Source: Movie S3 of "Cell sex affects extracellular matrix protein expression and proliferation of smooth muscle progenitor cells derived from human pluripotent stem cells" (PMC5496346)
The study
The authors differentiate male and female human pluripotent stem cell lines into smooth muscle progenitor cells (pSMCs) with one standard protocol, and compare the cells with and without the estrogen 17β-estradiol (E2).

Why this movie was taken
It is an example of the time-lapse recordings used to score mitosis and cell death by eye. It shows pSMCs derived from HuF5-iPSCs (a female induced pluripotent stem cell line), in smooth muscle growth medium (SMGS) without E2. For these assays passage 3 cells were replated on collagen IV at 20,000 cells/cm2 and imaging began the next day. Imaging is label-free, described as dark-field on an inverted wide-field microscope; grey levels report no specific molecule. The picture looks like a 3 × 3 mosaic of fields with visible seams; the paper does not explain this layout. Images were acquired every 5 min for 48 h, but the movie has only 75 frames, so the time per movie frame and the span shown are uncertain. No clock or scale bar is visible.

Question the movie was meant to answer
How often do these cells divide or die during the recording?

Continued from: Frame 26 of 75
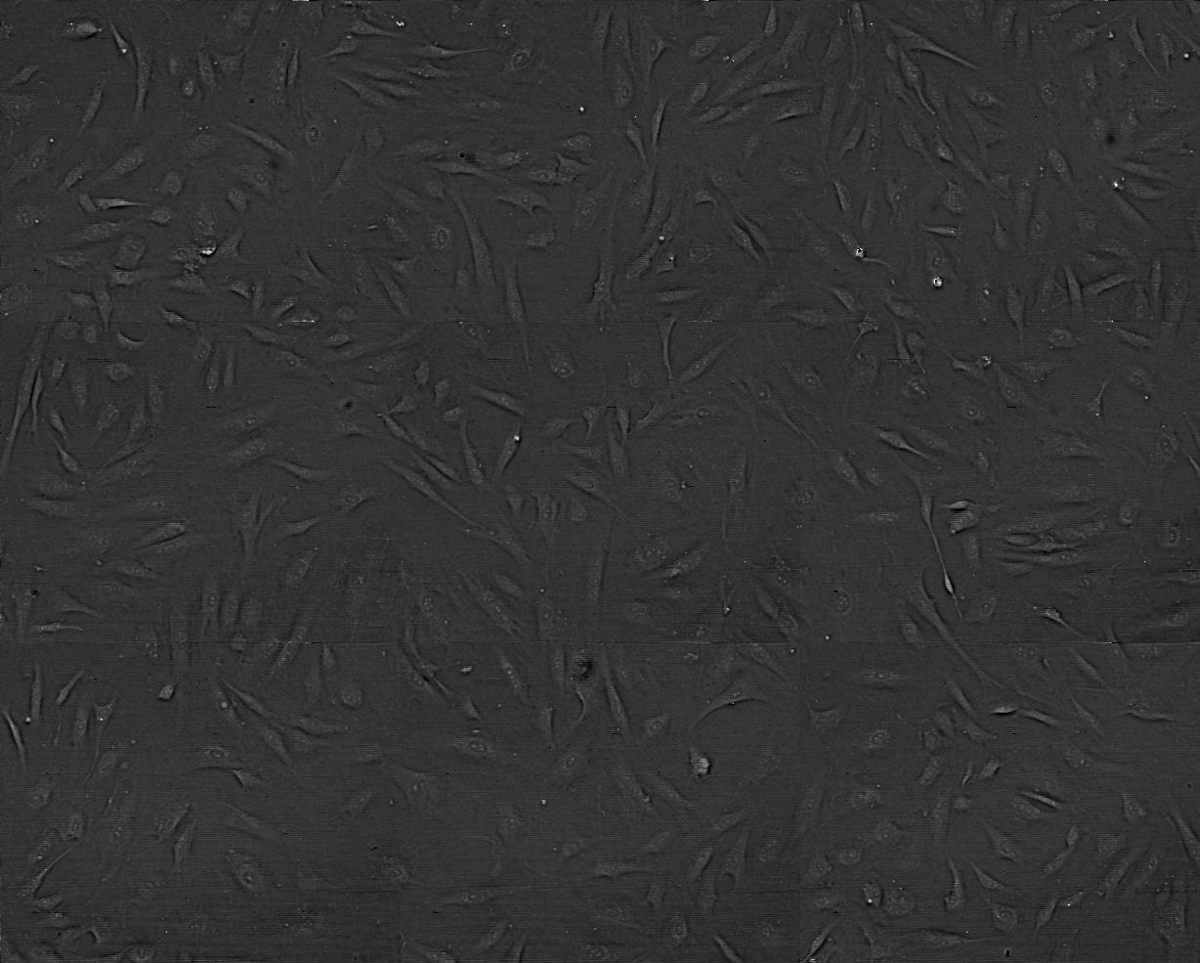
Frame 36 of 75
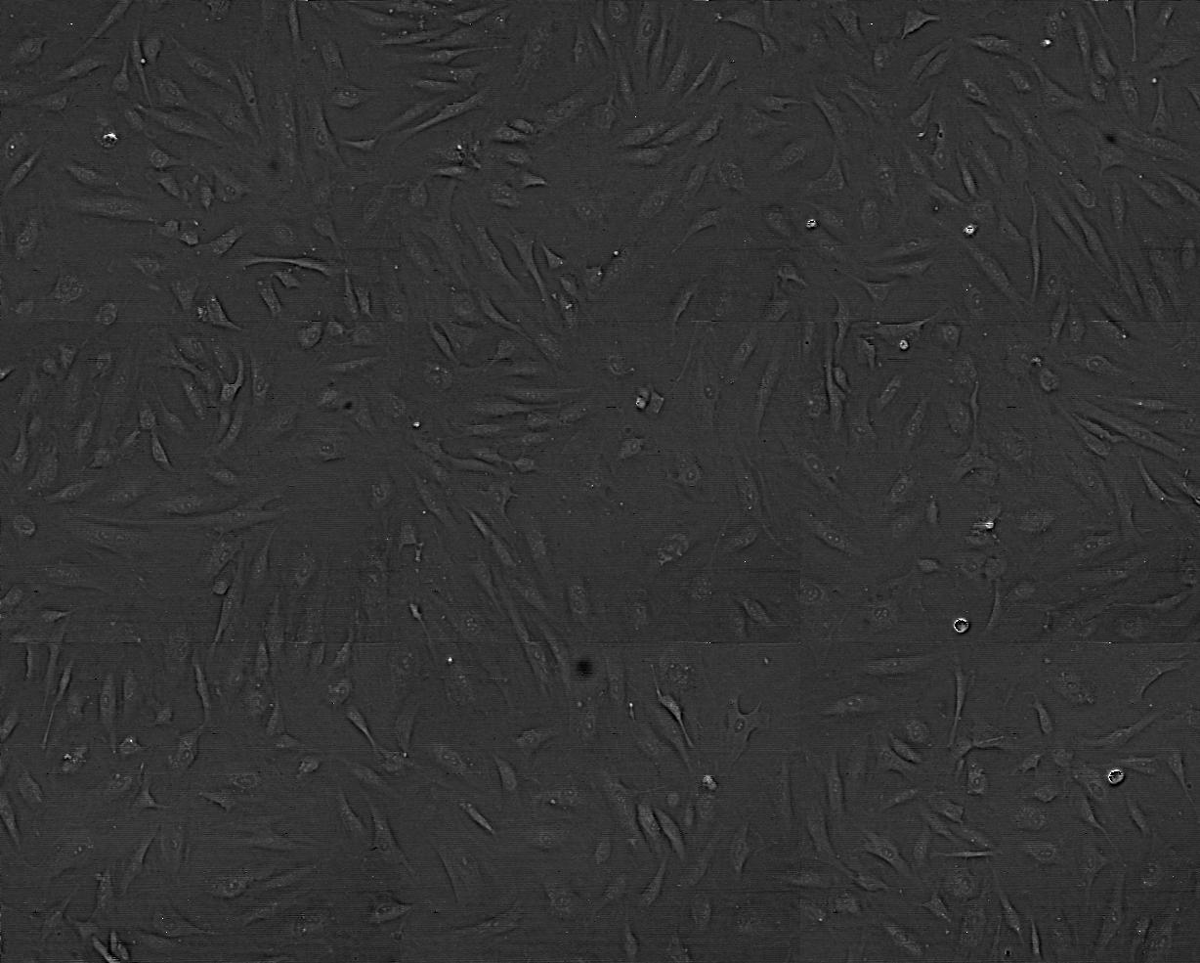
The progenitors continue to divide, one cell at a time. After almost no round cells at the last note, smooth round cells and touching pairs appear in several fields and usually lose that shape by the next sampled moment. Pairs in the upper left and upper right vanish as round forms without obvious fragments, as expected of daughters rebuilding adhesions. Two compact cells now sit together in the centre, probably recent sisters, and two large smooth round cells in the right-hand fields are likely mitotic but unresolved.

The rough body in the lower-central field has lost its long process and shrunk to a small granular lump, so it now looks more like a dying cell or debris than a viable, contracted one. Two compact remnants in the upper right shift but never spread, probably towed by migrating neighbours. New granular clusters in the lower left and upper centre could be fragmenting cells, but I cannot link either to an intact cell. Probable mitoses still outnumber convincing deaths.

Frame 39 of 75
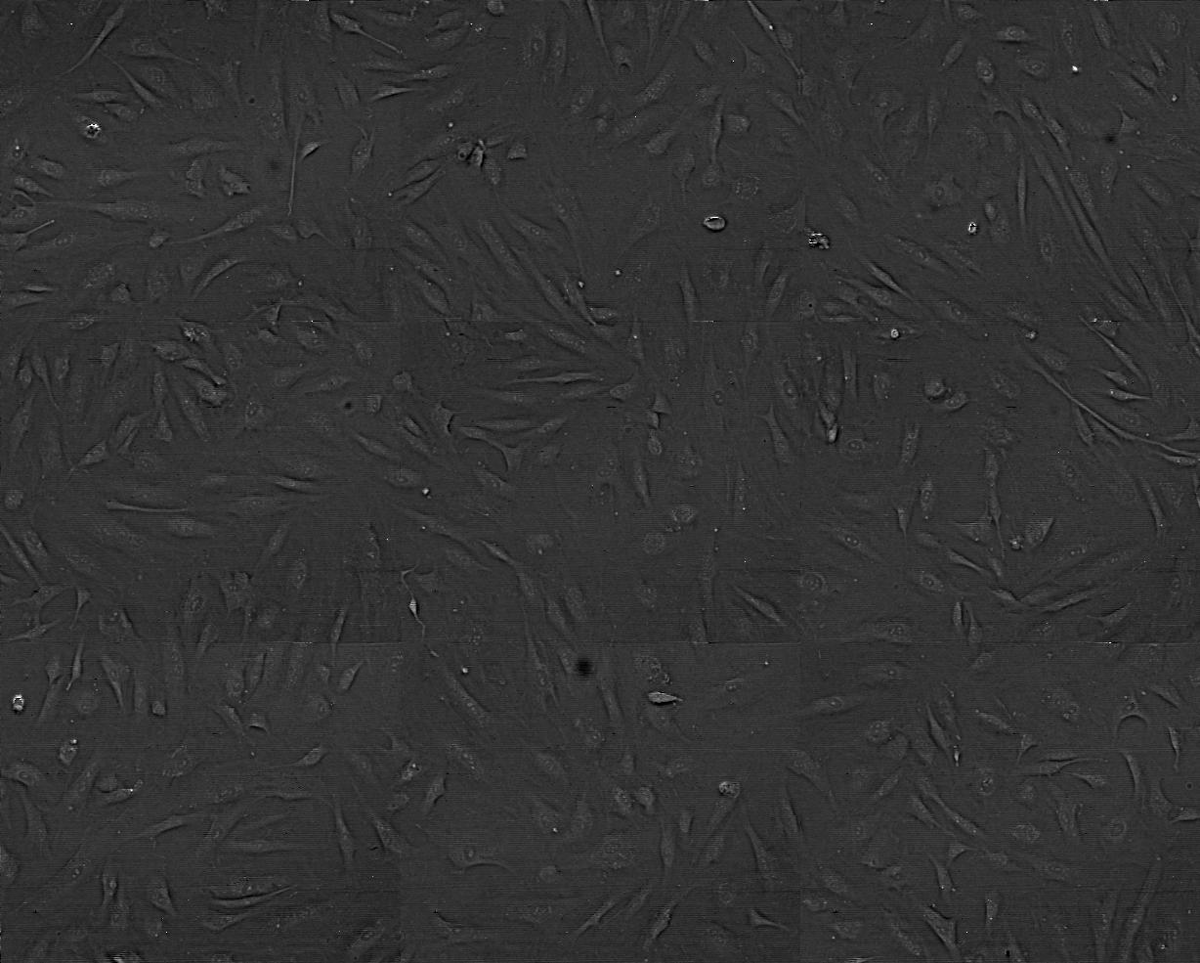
The progenitors are still entering and leaving mitosis quickly. The two large round cells in the right-hand fields were each replaced by the next frame by two small cells in the same place, so both divided and the daughters were already regripping the collagen. In the left part of the central field, one cell contracts to an oval, becomes smooth and round one frame later, then loses that form, as expected when adhesions are released and cortical tension rises before division; I cannot assign its daughters. A still larger, flat cell in the central field also rounds for a single frame and then flattens. The compact central pair gives way to flatter cells. A touching pair in the right-central field could be new sisters, and an oval cell in the upper centre may be mitotic.

Compact granular bodies in the upper left and upper right persist without spreading, and one on the right now forms an irregular cluster, probably dead material. The lower-left cluster I suspected of fragmenting now looks more like debris beside spread cells. The lower-central lump looks rounder and larger again, so its fate remains open. A granular body newly present at the left edge is only a death candidate.

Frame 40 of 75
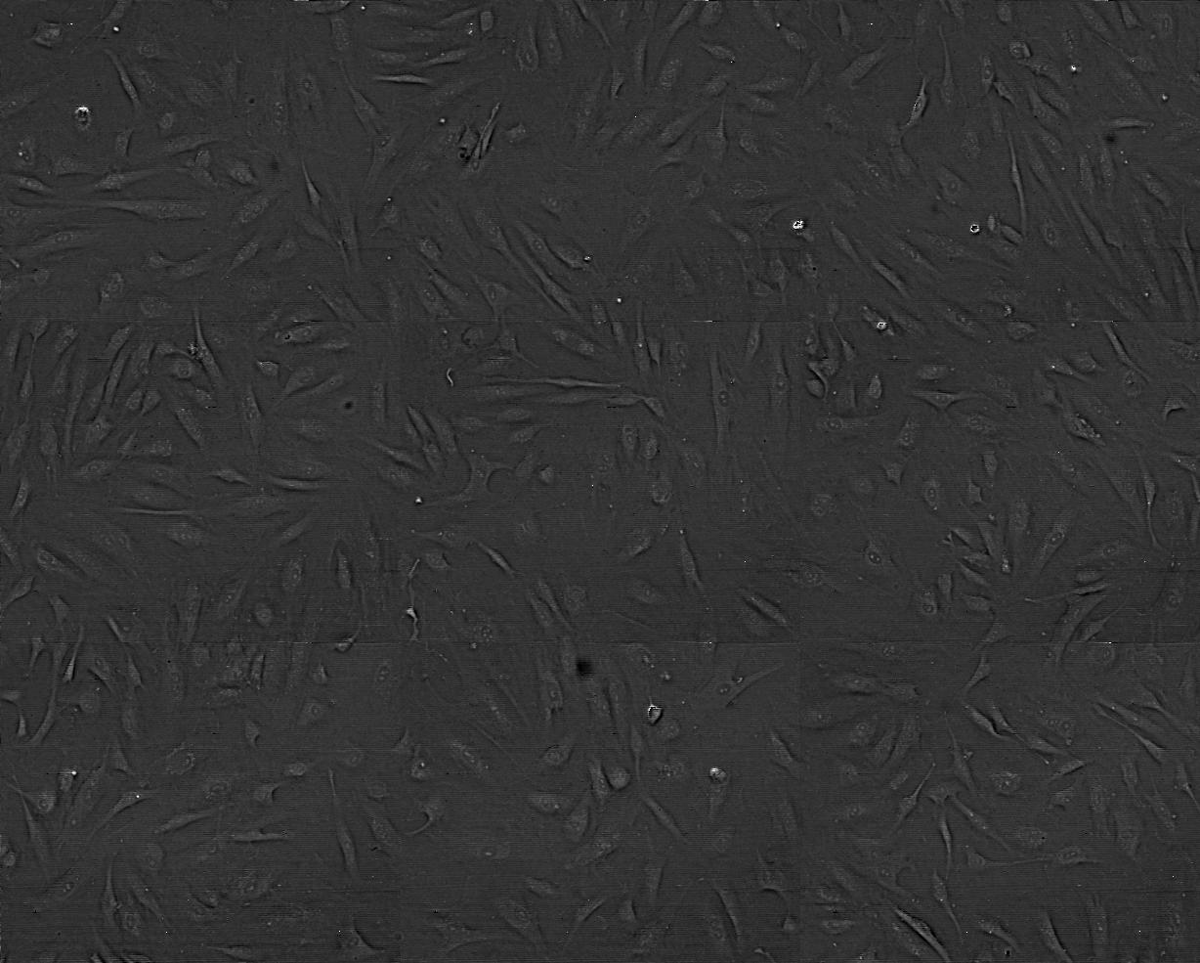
The progenitors that had rounded up are flattening again, and almost no smooth round cells remain. The oval cell in the upper centre is gone without fragments, and two small flat cells lie on either side of its former place, as expected of daughters rebuilding adhesions after mitosis. The touching pair in the right-central field has also lost its compact form, and flat cells now occupy that area, although neighbours have again moved and changed shape within one frame.

The granular body at the left edge, my earlier death candidate, is gone, and small flat cells now lie around its former place. That favours a cell that divided or respread, although detachment, with migrating neighbours filling the space, is still possible.

In the lower centre, a bright spindle has pulled into a compact, angular body; it could be rounding for division or retracting under stress. A thin, kinked cell in the left-central field remains poorly spread. The upper-left and upper-right compact bodies persist, and the lower-central lump is smaller again, but no new death can be scored.

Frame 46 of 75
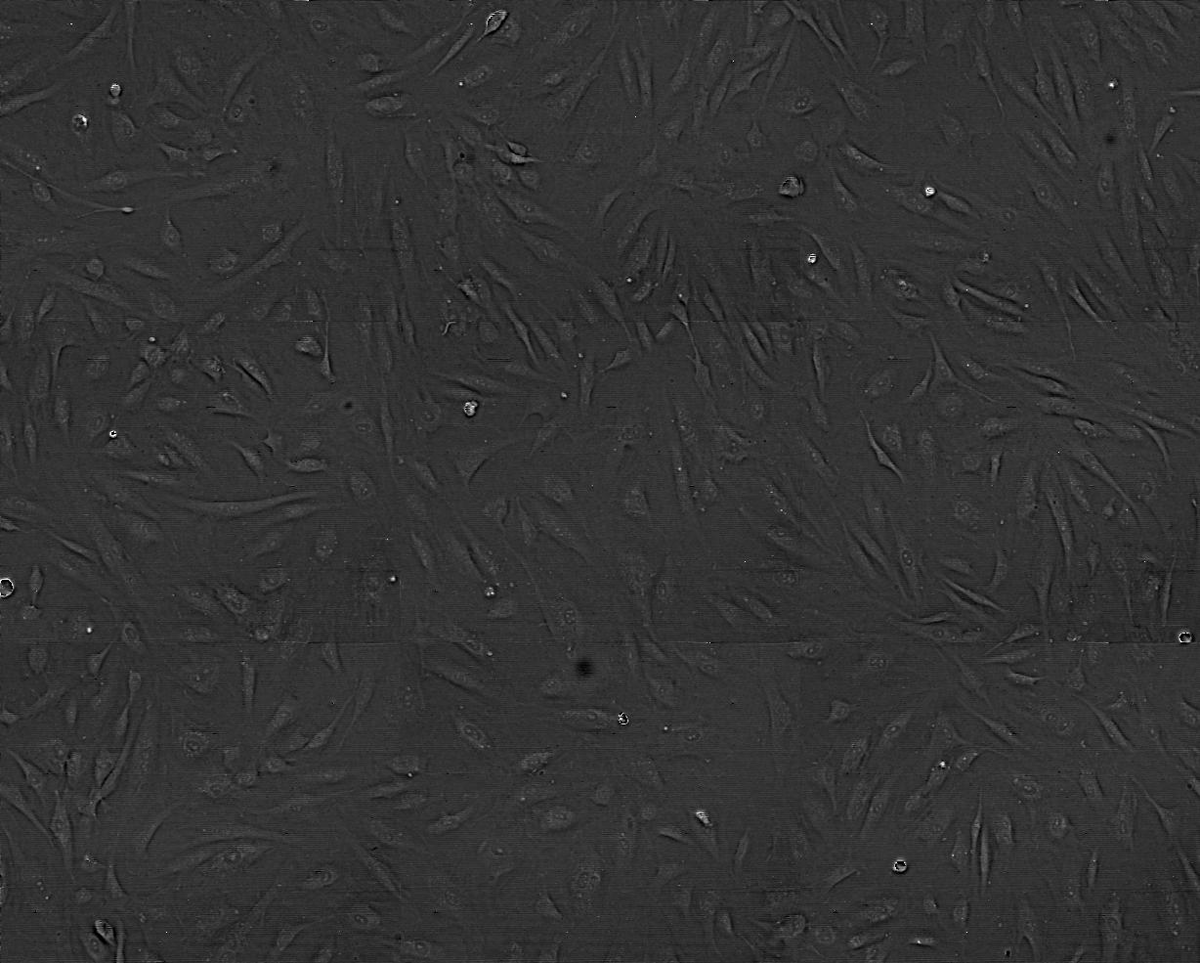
The progenitors pass through a busier run of mitoses, including two well-ordered divisions. A smooth round cell in the right-central field, and another in the upper left, are each replaced one frame later by adjoining compact bodies at the same place, then lose their round form by the next. Cytokinesis followed by rapid daughter respreading explains this best. Another touching pair in the upper centre vanishes as quickly. The rounded cells peak shortly before now, but nothing shows they are synchronised.

The contracted cell in the lower centre takes the other course. It stays in nearly the same place throughout, never respreads or yields a pair, and shrinks to a small granular body. This now favours death, probably apoptotic shrinkage, over the mitotic rounding I left open, and makes it the best-followed death candidate so far. The nearby lump also persists, as do the upper-right remnants.

A large, rough-surfaced round cell in the upper right-central area and a granular one left of centre are new; blebbing or late mitosis remain possible.

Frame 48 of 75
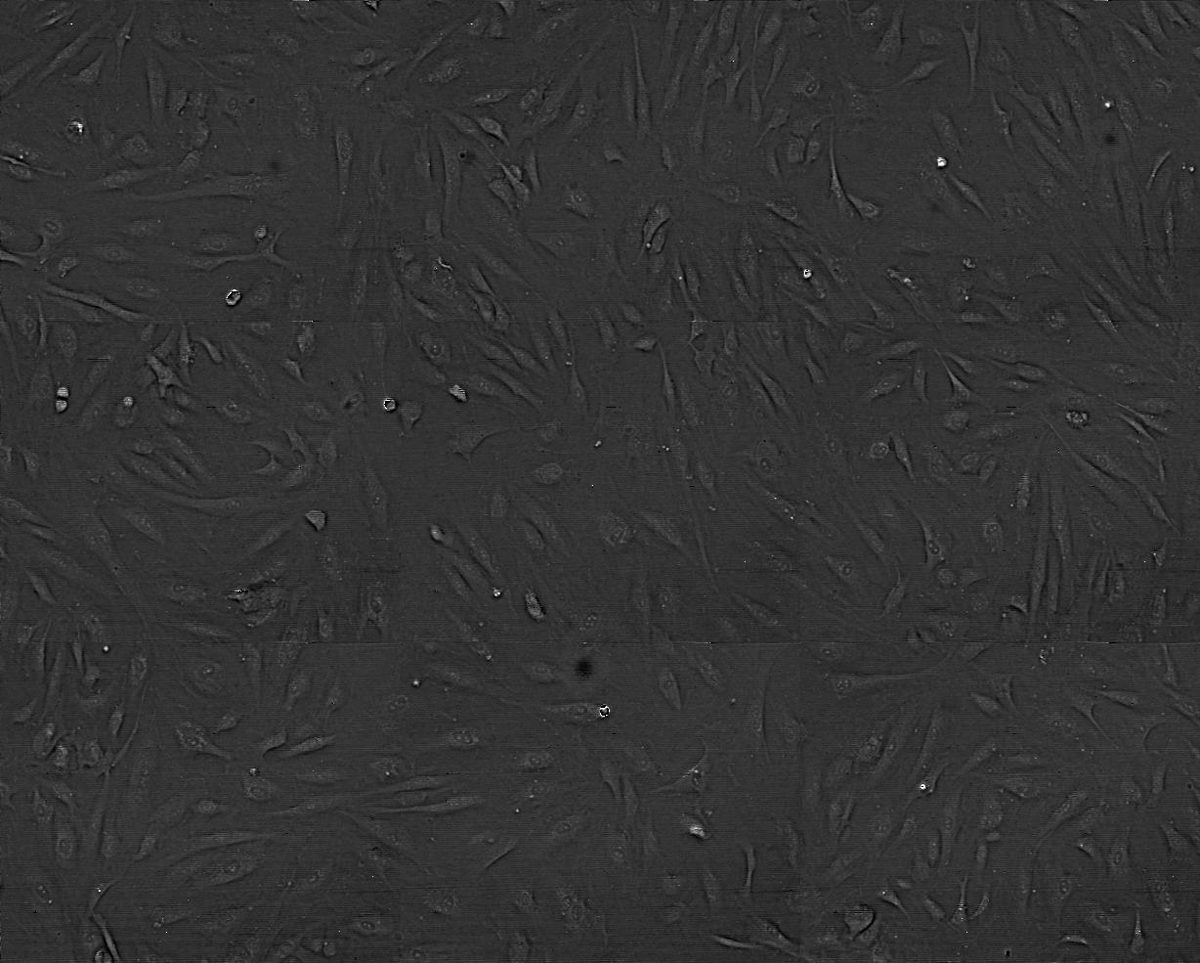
The progenitors stay in their busy run of mitoses, and the large, rough-surfaced cell I left open in the upper right-central area now looks mitotic. One frame later two small, flat cells lie side by side in its former place, probably its daughters. A touching pair of compact bodies a short way off is probably a second division, since an elongated cell lay there before, and it too loses its rounded form within a frame. A rough outline therefore does not mark death, as blebbing also occurs at the cortex of dividing cells. Near the top, a bright oval cell gives way to a two-lobed body, then vanishes as a round form, which fits cytokinesis and respreading. Several other compact cells upper left of centre come and go within a frame, one smooth and round and another already a touching pair, and a new pair at the left is probably sisters.

The granular cell left of centre turns rounder, then irregular, without respreading, so slow mitotic exit or death remains possible. The lower-central compact bodies and upper-right remnants persist. A rough, dark cell at the right is a new, unresolved candidate; no new death is convincing.

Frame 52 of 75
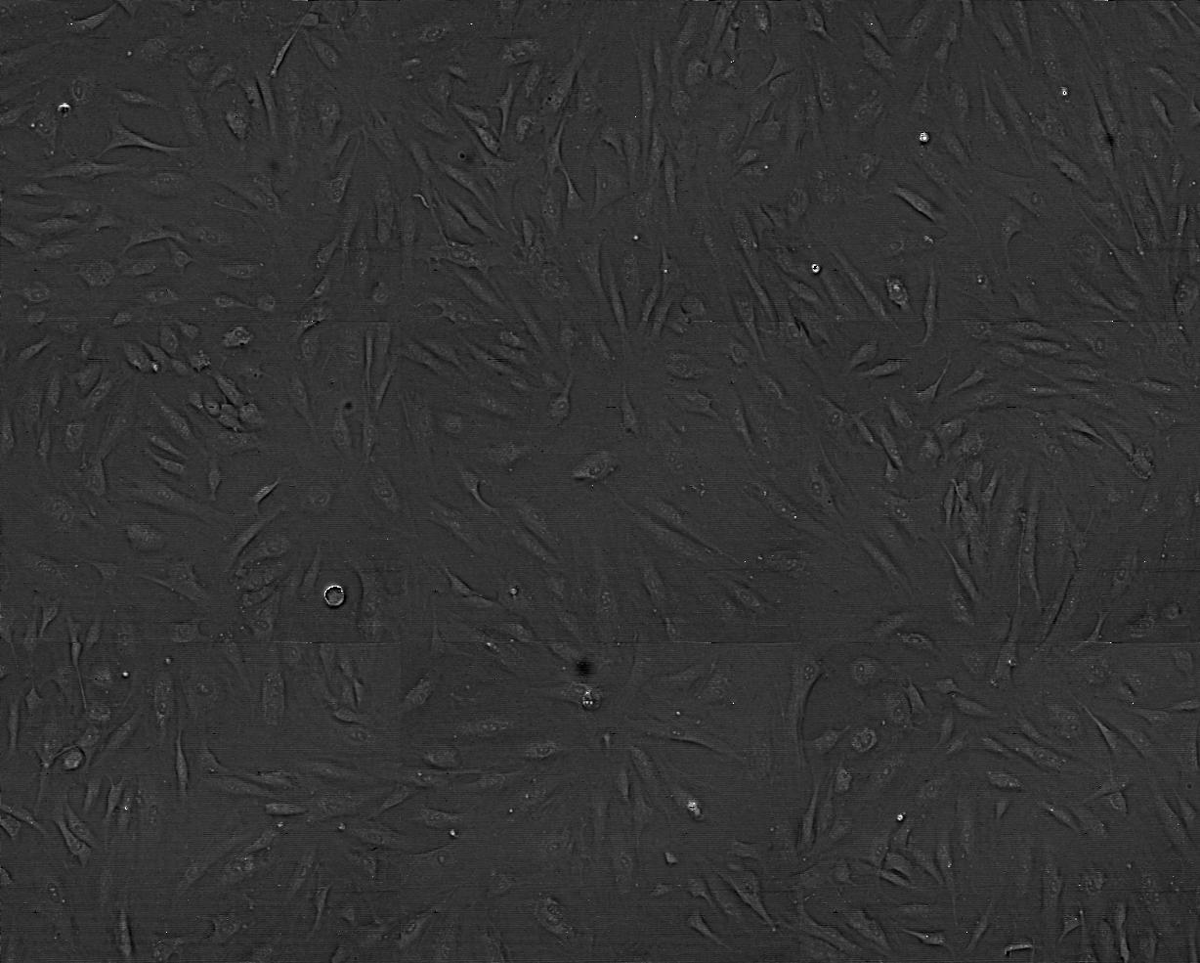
The progenitors keep completing mitosis, and three divisions on the left side of the population are now well supported. A compact, wedge-shaped cell is replaced one frame later by two touching bodies at nearly the same place, and both then lose their round form. Higher up, a large smooth round cell gives way to two cells side by side. Below them, an oval cell appears and is replaced one frame later by two small, elongated cells. Daughters thus seem to rebuild adhesions within about a frame, though cell identity is inferred from position. One large, smooth round cell remains among the left fields, probably in mitosis.

The granular cell left of centre no longer persists as a compact body, which weakens the death reading. A ragged, star-shaped patch on the left fades among spread cells, and retracted cells gather above it; ruffling, contraction or injury could explain either. In the upper left, one cell now stands out as a thin, bright, tapering rod. It seems to have retracted from the collagen along most of its edge, which is unlike the oval form of a cell entering mitosis, so it is a new candidate for stress or death. The lower-central bodies and upper-right remnants persist, but no death is yet convincing.

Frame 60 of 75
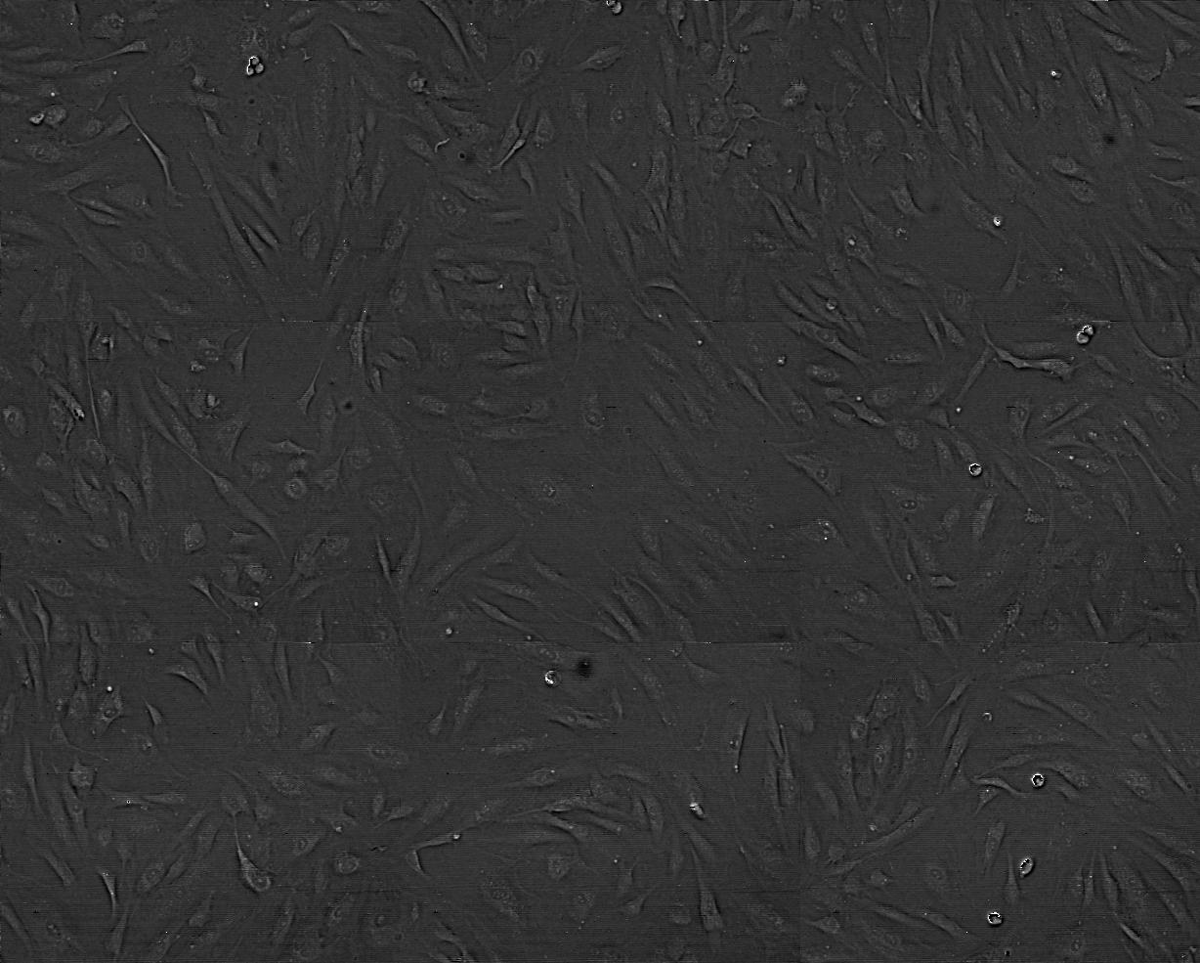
The progenitors keep dividing, but the clearest event in this interval is a death in the upper left. The thin, bright cell there pulls in its remaining length within two frames, becomes a small, refractile ball, and never respreads or splits. Retraction straight to a persistent compact body fits apoptotic shrinkage much better than mitosis, although no marker confirms it. Close by, a smooth round cell later gives way to two touching bodies, as in cytokinesis. They stay compact for at least one frame and now lie in a tight group of three with the dead cell.

The large round cell I left among the left fields resolves as a mitosis. One frame later two compact bodies, one rough-surfaced, lie just below and beside its former place, and neither then remains as a compact body, as expected of daughters rebuilding adhesions. A rough, knobbly group just to the left lasts longer, then gives way to flatter cells with a few bright granules, so I cannot separate late division from blebbing. Touching pairs in the upper centre, upper left and right fields also flatten within a sampled interval. Several smooth round or oval cells and a new pair now occupy the right fields, probably mitotic cells and sisters, though nothing shows they are synchronised.

An upper-right remnant drifts steadily without spreading, probably towed by migrating neighbours. One lower-central body stays put; the other shifts and looks rounder, its fate still open.

